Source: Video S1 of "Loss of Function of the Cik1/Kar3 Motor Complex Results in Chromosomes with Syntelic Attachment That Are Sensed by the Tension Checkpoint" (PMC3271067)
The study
The authors work with budding yeast (Saccharomyces cerevisiae) and ask what the motor protein complex Cik1/Kar3 does in attaching chromosomes to the spindle. To interfere with the complex when they choose, they overexpress the coiled-coil part of Cik1 (CIK1-CC) from a galactose-inducible promoter.

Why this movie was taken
It follows one chromosome in living cells instead of fixed samples. The cells lack SGO1 (sgo1Δ), a gene needed for the checkpoint that senses missing tension on chromosomes, and carry the CIK1-CC plasmid. They were arrested in G1 in raffinose medium, released into galactose medium for 2 h, then filmed on a galactose agarose pad at 25°C. Green: CEN4-GFP, marking the centromere region of chromosome IV. Red: TUB1-mCherry, marking microtubules, including the spindle. Single panel with several cells; one frame every 2 min, each a projection of 8 planes 0.5 µm apart. No clock is printed. The scale bar is labelled 1 (unit not printed, presumably µm).

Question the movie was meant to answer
Where are the chromosome IV centromere signals relative to the spindle and its ends, and how does this change over time?

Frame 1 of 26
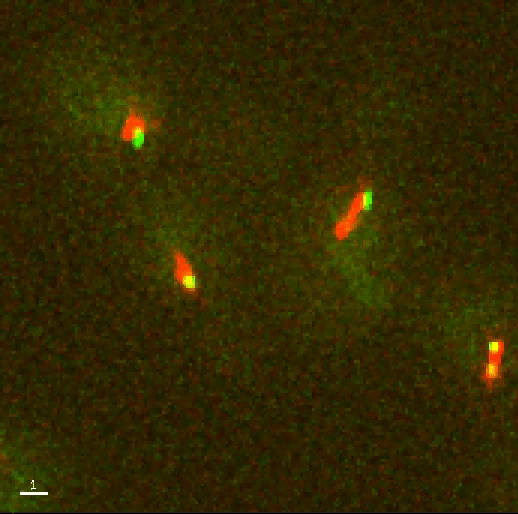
In budding yeast, each chromosome is held by a single kinetochore microtubule per sister centromere, running to spindle pole bodies embedded in the nuclear envelope. Early in the cycle, centromeres cluster near the old pole, and sisters often start out attached to the same pole. Normally Ipl1/Aurora B releases these tensionless attachments until the sisters bi-orient and are pulled apart while cohesin still holds their arms. Without Sgo1, cells respond poorly to missing tension, so uncorrected chromosomes may be carried into anaphase. CIK1-CC, presumably by competing with full-length Cik1 for Kar3, tests whether this minus-end-directed motor complex helps bring sisters to opposite poles.

Here four cells have short bar-like or compact Tub1 spindles, about 1 to 2 µm long, so none has entered anaphase elongation. In three, CEN4 is a single focus at or beside one spindle end, as expected if both sisters are tethered to one pole, though a chromosome still awaiting bi-orientation would look the same. In the most compact spindle, tilt could also hide the geometry. The fourth cell has two CEN4 foci roughly 1 µm apart along its spindle, consistent with bi-oriented sisters under tension. One frame cannot show whether the one-ended attachments persist; elongation will test that.

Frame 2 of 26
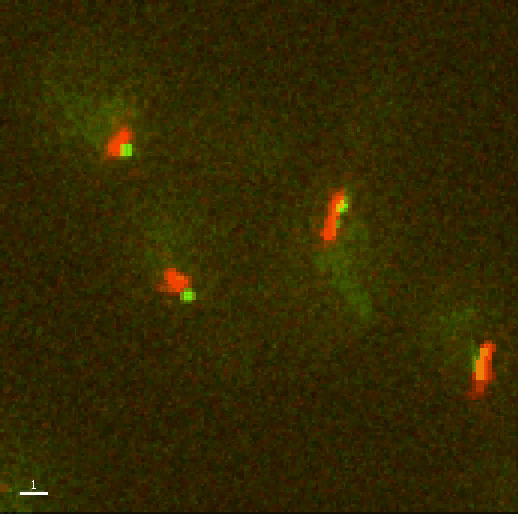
All four spindles are still short, about 2 µm at most, so no cell has started anaphase, and in three cells CEN4 stays nearer one pole as a single main focus. That persistence over 2 min fits both sisters being held from the same pole, but is too brief to exclude a correction still under way. In the cell with the longer bar-like spindle among these three, CEN4 now sits slightly inside the end rather than at its tip. A kinetochore microtubule growing or shrinking at its plus end could shift it this far without any change of pole, as could nuclear rotation. In the middle-left cell, CEN4 lies just off a blunter, probably tilted spindle.

In the fourth cell, the two CEN4 foci have given way to a dimmer streak along a spindle now nearly 2 µm long. Cohesin-linked, bi-oriented sisters often recoil and separate again before anaphase ("breathing"), so this is probably not lost attachment, though poor resolution of the dim signal could look similar.

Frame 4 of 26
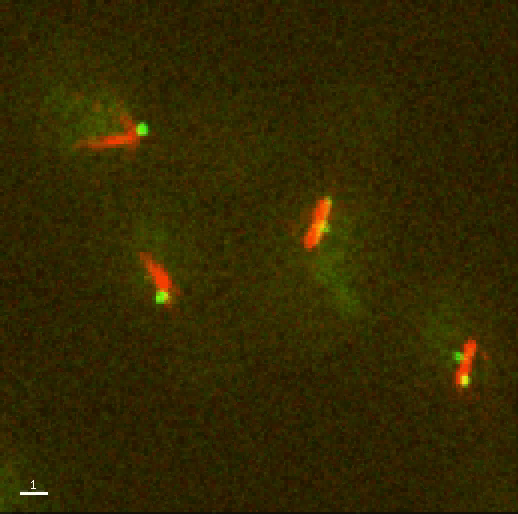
In two of the four cells, CEN4 sisters now appear to be pulled toward opposite poles, held by cohesin but stretched by bi-oriented kinetochores. The lower-right cell recovers two foci a little under 1 µm apart, which supports breathing rather than lost attachment. The cell with the longer central spindle goes from one main focus to a faint signal at one tip plus another past mid-spindle. My earlier grouping of it with the one-ended cells now looks doubtful, though the faint focus needs to persist.

In the two left-hand cells, CEN4 stays a single bright focus at one end of the Tub1 signal. Microtubules extend away from it, tapering in one cell and splaying into a V with an arm just over 2 µm long in the other. Those shapes suggest cytoplasmic microtubules from poles that may be barely separated, so "spindle" may have been premature and CEN4 may simply sit beside its pole before bipolar assembly. Same-pole attachment remains possible. No anaphase elongation is evident.

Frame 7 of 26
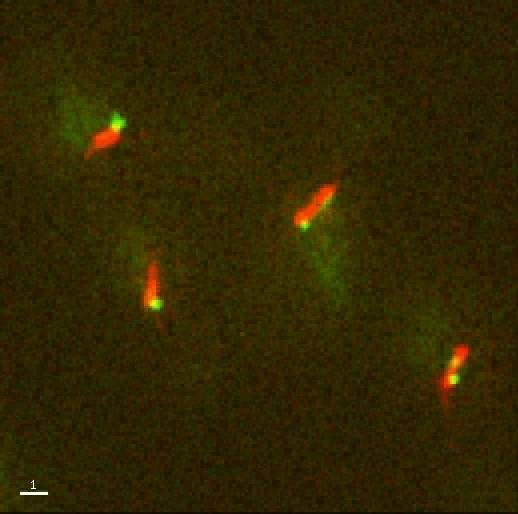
In two cells CEN4 stays with one pole, while in the lower-right cell the sisters keep separating and recoiling, as expected of bi-oriented kinetochores pulling against cohesin. There the signal blurs into the spindle, then resolves again into two foci about 0.6 to 0.8 µm apart, on a spindle still about 1.5 µm long.

The central cell is less settled. CEN4 smears along its roughly 2 µm spindle, then gives a focus at the pole opposite the earlier faint tip signal, with weak signal in the other half. Stretched sisters fit this, but so would an unstable attachment moving between poles.

In the upper-left cell the V's second arm disappears and the other shortens, leaving a compact Tub1 bar. This supports dynamic cytoplasmic microtubules, probably shrinking, though tilt may contribute. CEN4 remains at the same end there and in the middle-left cell, now 12 min into the movie. Same-pole attachment is thus more plausible, but whether their poles have separated remains unclear, and no spindle has entered anaphase.

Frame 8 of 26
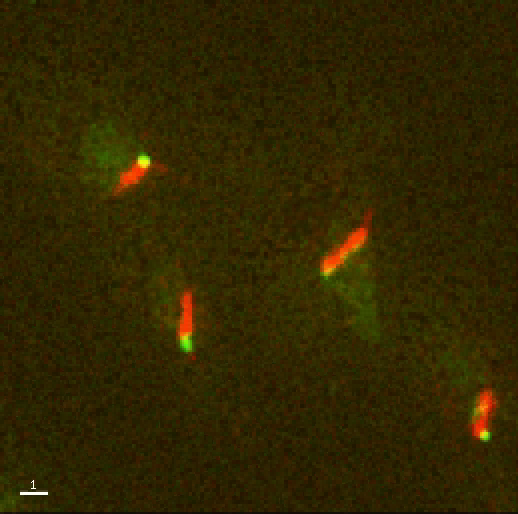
In the lower-right cell, the CEN4 sisters are pulled further apart, with one focus now at the spindle tip and a dimmer one near mid-spindle. Their spacing rises from about 0.65 to 0.9 µm while the spindle stays near 1.6 µm, so this is probably another stretch of bi-oriented, cohesin-linked centromeres rather than anaphase.

In both left-hand cells, CEN4 remains a single bright focus at the same end. Faint Tub1 signal now projects beyond that end in the upper-left cell, opposite its tapered end, and the middle-left cell has a more uniform bar about 2 µm long with a faint trace past CEN4. Those are probably cytoplasmic microtubules from the CEN4-side pole, making a bipolar spindle more likely than I allowed earlier and strengthening, without proving, same-pole attachment.

The central cell keeps its main CEN4 signal at the same pole, now dimmer, so rapid switching is not supported, but its second sister is unresolved. Its spindle is only slightly longer, about 2.1 µm, and a cytoplasmic microtubule now extends from the opposite pole.

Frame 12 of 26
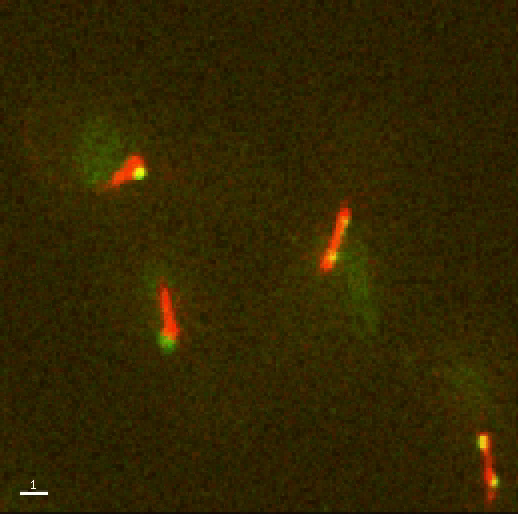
The two right-hand cells now behave more clearly as bi-oriented, with sister centromeres pulled apart by opposing kinetochore microtubules. In the central cell the second CEN4 focus resolves and persists, with spacing growing from about 1.0 to 1.4 µm, each focus inside its pole. The earlier one-sided signal was therefore probably a poorly resolved sister. The lower-right sisters draw closer and blur before separating to about 1.5 µm. That spindle first shifted about 2 µm in one 2-min step, then a curved microtubule briefly trailed from one pole, so cytoplasmic microtubules probably move it, perhaps through dynein. Both spindles are only about 2.3 to 2.4 µm long, so anaphase elongation is not established.

In the left-hand cells CEN4 stays at the broad end of a tapering Tub1 wedge, stretching or shifting around it. In the middle-left cell it briefly resolves into two foci about 0.3 µm apart at that one end, then merges again, so the sisters can part slightly without being pulled to opposite sides of the array. The wedge shape weakens my earlier lean toward long bipolar spindles: poles may be close together at that end, with cytoplasmic microtubules forming the taper. Same-pole attachment thus remains unproven.

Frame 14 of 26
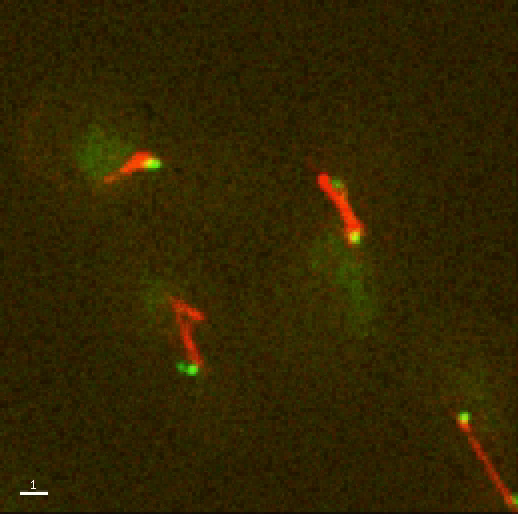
The lower-right cell has entered anaphase, and its CEN4 sisters are going to opposite poles. Their spacing grows from about 1.5 to 2.5 and then at least 3.5 µm in 4 min, while the Tub1 spindle lengthens and thins, with a focus at each end. This implies that cohesin has been cleaved and confirms bi-orientation of this chromosome.

The middle-left cell is the telling contrast: two CEN4 foci, about 0.4 µm apart, now lie at the same end of a thin Tub1 segment roughly 2 µm long, with a second arm folding back from the other end. If the segment is an elongating spindle and the arm a cytoplasmic microtubule, both sisters are probably tied to one pole. Their small separation does not show that cohesin is gone, because a similar split appeared briefly while the array was still a short wedge. The reverse assignment of segment and arm remains possible, so further elongation must decide.

The central spindle pivots about 45° but reaches only 2.6 µm, with its sisters about 2 µm apart, so it may be nearing anaphase. In the upper-left cell, CEN4 stays at the broad end.

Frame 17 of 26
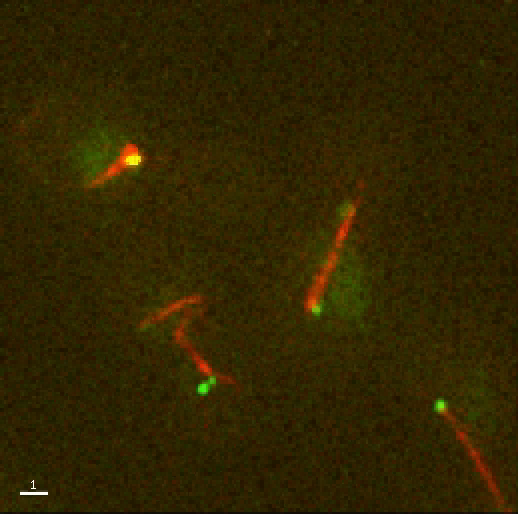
The central cell has now entered anaphase, with its CEN4 sisters moving to opposite poles. Its spindle stays near 2.5 µm for one more step while pivoting again, then lengthens to about 3.1 and 3.9 µm over 4 min and thins, probably as kinesin-5 motors slide interpolar microtubules apart. A CEN4 focus now sits near each pole, confirming bi-orientation. In the lower-right cell, at least 4.4 µm of spindle is visible, so elongation probably continues, but its second pole has left the field.

In the middle-left cell, the sisters merge for two frames, then reappear about 0.4 µm apart at the same end. A short microtubule now projects beyond that end, supporting a pole there and strengthening same-pole segregation. The Tub1 array bends and kinks, however, so where the spindle ends and cytoplasmic microtubules begin is still uncertain. Because the sisters part and merge by the same small distance, with no lasting separation, the state of their cohesion cannot be read from them.

The upper-left cell shows no elongation, and CEN4 stays at its broad end.

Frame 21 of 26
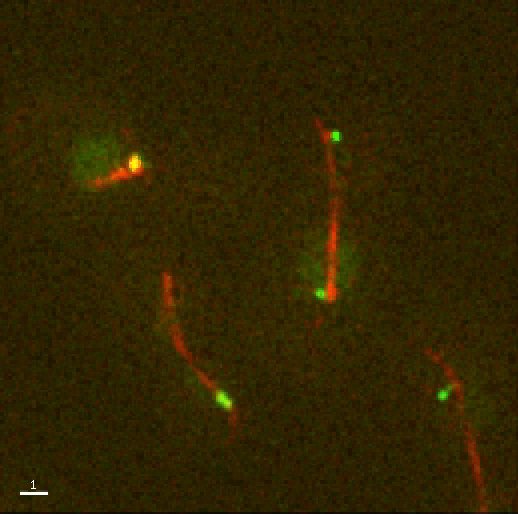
The central cell is carrying its CEN4 sisters further apart as anaphase spindle elongation continues. Its spindle grows steadily from about 3.9 to 5.9 µm in 8 min, roughly 0.25 µm/min, with one CEN4 focus staying near each pole. Sliding of interpolar microtubules, with plus-end growth to maintain their overlap, is the probable driver, while pivoting and short microtubules beyond the poles point to cytoplasmic forces.

In the middle-left cell, the folded-back arm fades and the kinked array straightens into a gently curved one about 5.5 µm long. Both CEN4 foci stay at one end, merging and re-resolving next to the pole, with a short microtubule projecting beyond. This strengthens an anaphase spindle carrying both sisters to one pole, and the arm was probably cytoplasmic. A dimmer stretch toward the far end leaves that pole's position uncertain.

The lower-right cell keeps one CEN4 focus beside its visible pole, where a cytoplasmic microtubule now extends. The upper-left cell's CEN4 moves around the broad end without elongation, so its attachment remains untested.

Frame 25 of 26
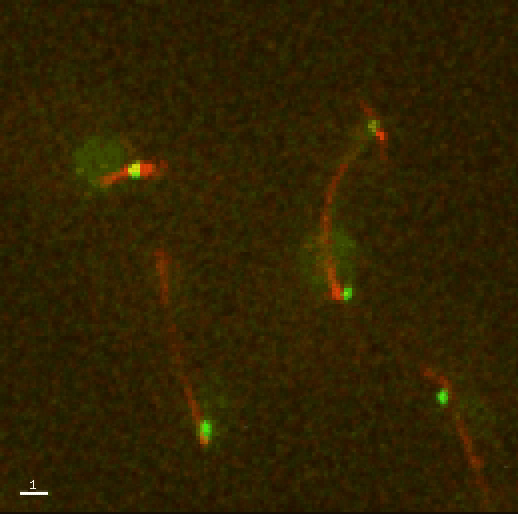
The middle-left cell is now very probably missegregating chromosome IV: its spindle lengthens from about 5.5 to 7 µm in 8 min, yet all resolved CEN4 signal travels with one pole and none appears at the other. A short hook of Tub1 briefly projects from the far end, supporting a pole there and easing my doubt about its position. The sisters merge into one elongated signal, so their cohesion cannot be judged. By the end the mid-spindle dims, perhaps as few interpolar microtubules remain or disassembly begins, though bleaching could contribute.

The central spindle has nearly stopped elongating, at about 6 to 6.5 µm, and bows while keeping a CEN4 focus at each pole. Cytoplasmic microtubules pushing or pulling its poles could bend it. Those at the lower-right cell's visible pole shrink and regrow.

In the upper-left cell, Tub1 now extends to both sides of CEN4, possibly a short spindle plus a cytoplasmic microtubule, but no anaphase has tested its attachment.

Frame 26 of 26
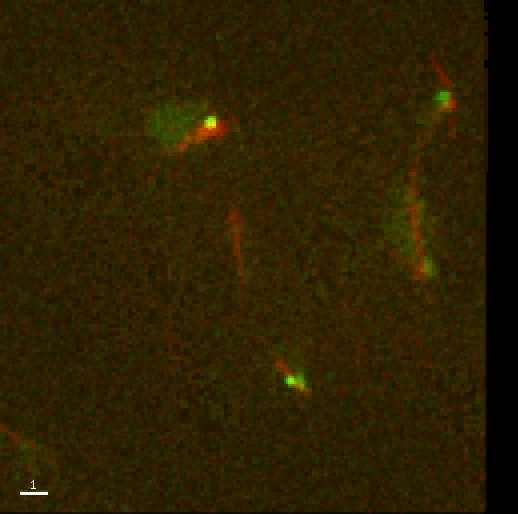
The middle-left cell's anaphase spindle is now probably coming apart at its middle. Tub1 vanishes from roughly 3 µm of the midzone, leaving a segment near each pole, although the unbroken short array of the upper-left cell fades only slightly over the same step. This makes disassembly or breakage more likely than bleaching alone as the cause of the earlier dimming. The two segments lie at an angle, but the intact array was bent about as much earlier, so the angle does not show lost bracing. The field shifts in the same step and the central spindle also fades in one half, so a change of focus could exaggerate the gap. The poles remain about 7 µm apart, with all visible CEN4 signal, an elongated spot with a hint of two foci, at one and none at the other. Chromosome IV has thus very probably missegregated, consistent with same-pole attachment left uncorrected before anaphase.

The central cell's sisters stay about 6.1 µm apart at opposite poles, so elongation has paused. Its spindle is straighter. The upper-left cell still shows no anaphase, and the lower-right cell has left view. Without a control, these few cells cannot separate CIK1-CC's effect from that of sgo1Δ.

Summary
Each sister centromere is held by one kinetochore microtubule. If sisters bi-orient, opposing pulls stretch them against cohesin until anaphase releases them; if both are held by one pole, little tension builds, and without Sgo1 this is poorly sensed and poorly corrected (PMC4063673).

From 0 to about 22 min, all four cells kept short Tub1 arrays. In the two right-hand cells, CEN4 separated and recoiled or blurred repeatedly, as bi-oriented sisters do. In the two left-hand cells, CEN4 stayed at one end. The lower-right cell entered anaphase between about 22 and 26 min and sent sisters apart before its second pole left the field. The central cell followed at about 30 to 32 min, reaching about 6 µm with CEN4 near each pole. The middle-left array, ambiguous at 26 min because of a folded-back arm, straightened by 40 min and reached about 7 µm by 48 min with all visible CEN4 at one pole. Its midzone signal was gone at 50 min. The upper-left cell never elongated.

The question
The movie answers this partly. Two cells separated CEN4 to opposite poles: the lower-right cell (frames 12 to 14) and the central cell (frames 12, 17, 21 and 26). One cell, the middle-left, kept CEN4 at the same end from frame 1, showed two foci 0.3 to 0.4 µm apart there in frames 11, 14, 17 and 20, and carried them with one pole through elongation (frames 21 to 26), very probably missegregating chromosome IV. The upper-left cell's CEN4 stayed at or near one end without an anaphase test. Poles were unmarked, so early pole separation and same-pole attachment are inferred. Four cells and no control cannot show that CIK1-CC caused the error.

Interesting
First, the upper-left cell keeps a short, wedge-shaped Tub1 array for 50 min while its neighbours go through anaphase. It may be late in the cycle, unable to separate its poles, or held by the checkpoint for unattached kinetochores. I cannot choose between these; marking poles with Spc42 and deleting MAD2 would help.

Second, the left-hand cells show splayed, kinked or folded-back microtubules, probably cytoplasmic. In other work, acute loss of Kar3 gives more cytoplasmic microtubules before anaphase, while loss of Cik1 mainly shortens or breaks metaphase spindles and raises cytoplasmic microtubule number only in anaphase (PMC10281266). CIK1-CC overexpression itself is reported to leave spindle geometry intact (PMC4063673). An effect here would therefore fit better if CIK1-CC also takes Kar3 from its cytoplasmic partner Vik1, which is a guess. My confidence is low. Comparing microtubule number and length, with poles marked, against empty-vector sgo1Δ cells would test it.

Third, anaphase CEN4 at times lies beside the pole, about 0.6 µm off it in the lower-right cell (frame 21), where a faint CEN4 thread seems to join the focus to the spindle. The label's distance from the centromere, stretched chromatin or loose tethering could explain this. The offset is clear; its cause is not. Imaging CEN4 with a kinetochore marker such as Mtw1 would separate these.

